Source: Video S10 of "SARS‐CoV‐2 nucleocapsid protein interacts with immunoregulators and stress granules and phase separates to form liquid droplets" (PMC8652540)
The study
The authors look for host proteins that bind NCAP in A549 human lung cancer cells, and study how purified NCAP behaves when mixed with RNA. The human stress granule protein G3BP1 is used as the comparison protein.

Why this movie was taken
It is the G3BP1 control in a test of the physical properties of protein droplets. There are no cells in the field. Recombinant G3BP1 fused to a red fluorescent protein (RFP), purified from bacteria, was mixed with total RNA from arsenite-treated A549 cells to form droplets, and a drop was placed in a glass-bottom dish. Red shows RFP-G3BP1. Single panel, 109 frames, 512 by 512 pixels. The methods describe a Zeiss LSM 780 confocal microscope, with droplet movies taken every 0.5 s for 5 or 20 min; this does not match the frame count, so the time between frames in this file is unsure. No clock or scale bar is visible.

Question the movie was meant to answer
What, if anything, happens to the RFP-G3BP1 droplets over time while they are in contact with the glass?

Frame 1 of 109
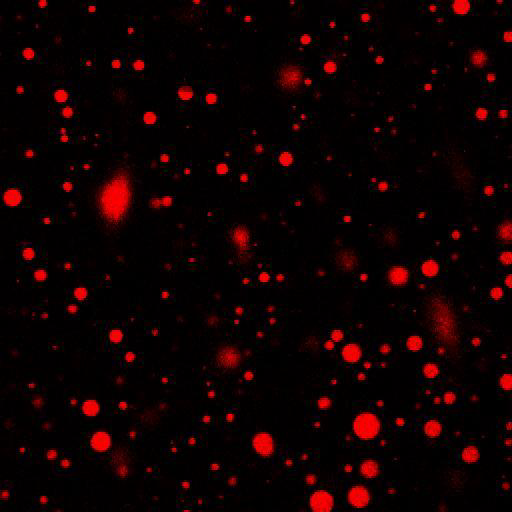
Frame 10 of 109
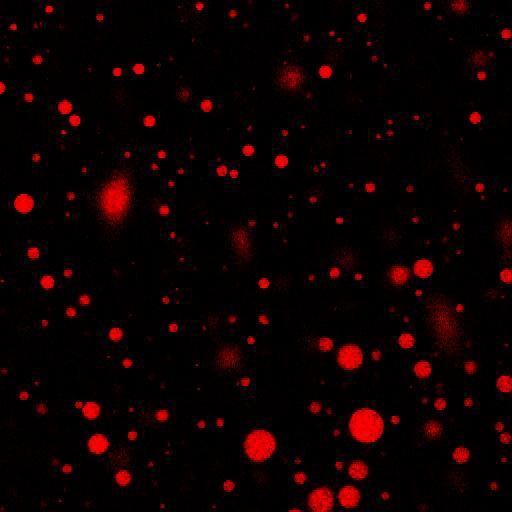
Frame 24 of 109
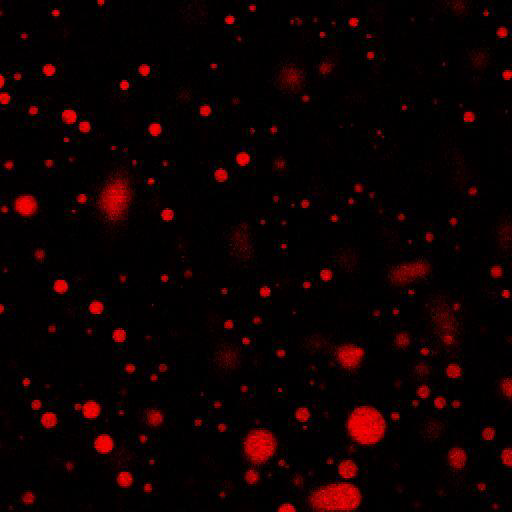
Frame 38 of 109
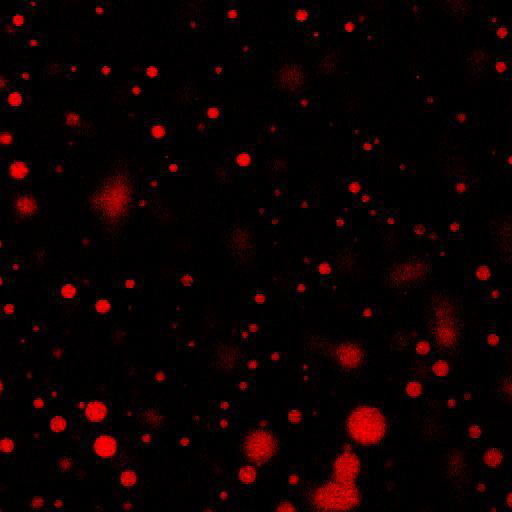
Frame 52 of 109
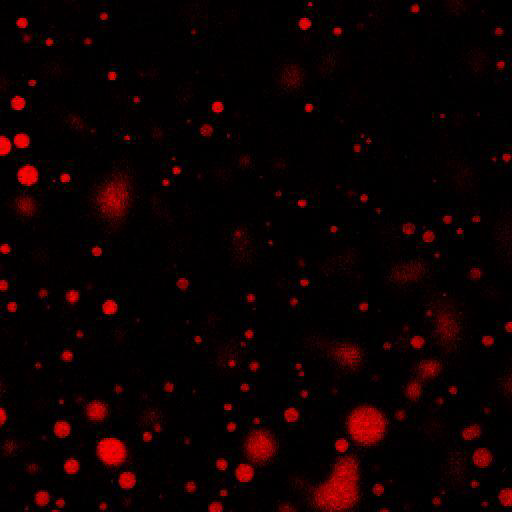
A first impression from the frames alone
The G3BP1 control is probably not independent: GFP-NCAP occupies the same droplets and footprints. Earlier notes compared this file with the study's GFP-NCAP and two-channel movies and found the same field frame for frame, with GFP-NCAP in essentially the same droplets. The background describes RFP-G3BP1 mixed with RNA only. If the match holds, fusion and wetting here belong to a mixed NCAP-G3BP1-RNA condensate, and G3BP1 may be co-scaffold or client. This affects what the control can show. The sheets given here contain only the RFP channel, so the claim rests on the earlier comparison; bleed-through between channels is also possible.

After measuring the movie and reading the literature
G3BP1 "control" movie also contains viral NCAP
The movie presented as surface wetting of human G3BP1 droplets is the red half of a two-colour recording in which the viral NCAP signal sits in the same droplets, so it cannot show what G3BP1 droplets do without NCAP.

The test this claim most needs, each protein imaged alone in both channels plus the microscope metadata, cannot be run here. What can be shown is narrower but firm.

Video S10 (red), Video S9 (green, GFP-NCAP) and Video S11 (two-colour) are one recording. Same-numbered frames of S10 and S9 correlate at 0.95-0.99 in 109 of 109; the best match is the same frame in 97 and within 1-4 frames in the remaining 12, when the field is mostly pinned. Outside pinned areas the match is 0.97 at the same frame and fades to 0.03-0.15 twenty frames away, so freely moving droplets coincide only at the same moment. An unrelated droplet movie gives at most 0.06. In four frames up to 85, 420 of 420 red objects contain green and 472 of 472 green objects contain red; late frames are weaker, down to 53 of 118 in the reverse test at frame 109. S4, S5 and S6 form a second such set.

Leakage of one colour into the other does not explain it completely. The red/green ratio differs between droplets. Position, size, brightness and clipping explain 30-40% of that, but the remainder stays with each droplet (r=0.66 at one frame, 0.54 at eight; similar in droplets that moved; near zero shuffled). The ratio also falls from 0.87 to 0.52, probably from RFP bleaching, which I did not test. Against me, pixel noise is correlated at 0.28, so partial leakage remains open.

The explanation is ordinary. A mixture was imaged in two colours and the channels were presented separately. The paper reports the mixing and colocalization and titles S11 accordingly; I did not find, in the passages read, that S9 and S10 are S11's channels. Figure 6D shows separate single-colour wetting stills, so G3BP1 wetting does not rest on S10 alone. Figures S8 and S9 were not available.

The wider reading, co-scaffold or client, is untested, as is any effect of NCAP on wetting. Shared condensates are known: purified G3BP1 induces co-condensation with N through F17, and N colocalizes with G3BP1 in a DNA mixture, while another study finds N inhibits G3BP1-RNA droplets. What remains new is a record-keeping point: S9 and S10 are one experiment, not a test and its control.

One droplet seems half poor in red and evens out over about eight frames. Of 12 candidates inspected it is the only one, and photobleaching or defocus could account for it.

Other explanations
(1) Red is wholly GFP bleed-through: under 3%. Against: a scaled copy needs one R/G; it is 0.47-1.27 across droplets at frame 1, persists per droplet after correcting for position, size, brightness and clipping, falls with time, and differs across one droplet. For: correlated noise; ratio also depends on position (r=0.41, 0.28 at frame 1) and size (r=0.31), which optics could cause.
(2) Green is wholly RFP bleed-through: under 2%. Field means, red 16.5 to 13.4 while green 20.7 to 25.6 by frame 52; spectral direction unfavourable (established knowledge).
(3) Separate look-alike G3BP1-only sample: under 1%; freely moving droplets match only at the same frame (0.97 against 0.03-0.15 at 20 frames).
(4) Wrong file uploaded for a real G3BP1-only movie: about 0.2, untestable; the S4/S5/S6 triplet with the same arrangement speaks against it.
(5) Falling R/G is RFP bleaching rather than G3BP1 loss: about 0.7, inferred from the field-wide fall; not directly tested.

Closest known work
Nearest: PMC11044841 (opened, passages): purified G3BP1 induces co-condensation with N-WT but not N-F17A, and lowers the threshold for N-RNA co-condensation. Same: shared reconstituted N-G3BP1 condensates. Differs: DIC imaging; no wetting movie in the passages read. What is left as new is only the file-level point that S9, S10 and S11 are one recording.
PMC8652540 (source, opened): reports the mixing and colocalization itself.
PMC10131525 (opened, passages): recombinant N condensates colocalize with G3BP1, with cGAS and DNA present.
PMC8368218 (opened): N inhibits G3BP1-RNA phase separation through its ITFG motif and RNA-binding domain; not comparable here without a G3BP1-only movie.
PMC7820290, PMC7699647 (opened, passages): association of N with G3BP1 condensates in cells.
PMC9215227, PMC8983322: search results only.

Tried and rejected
Channel lag from moving droplets: offset-to-step slope 0.018 and 0.038, too small to tell simultaneous from line-sequential scanning. Noise correlation as a bleed-through test: 0.28, but common scan noise gives the same sign; inconclusive and kept as evidence against. Bleaching in fixed boxes: boxes missed droplet centres; not used. Ratio persistence without covariates (0.79 to 0.42) overstated the case; replaced by the corrected 0.66 to 0.38. Search for more two-part droplets: 11 of 12 candidates failed. Scaffold or client: not testable.

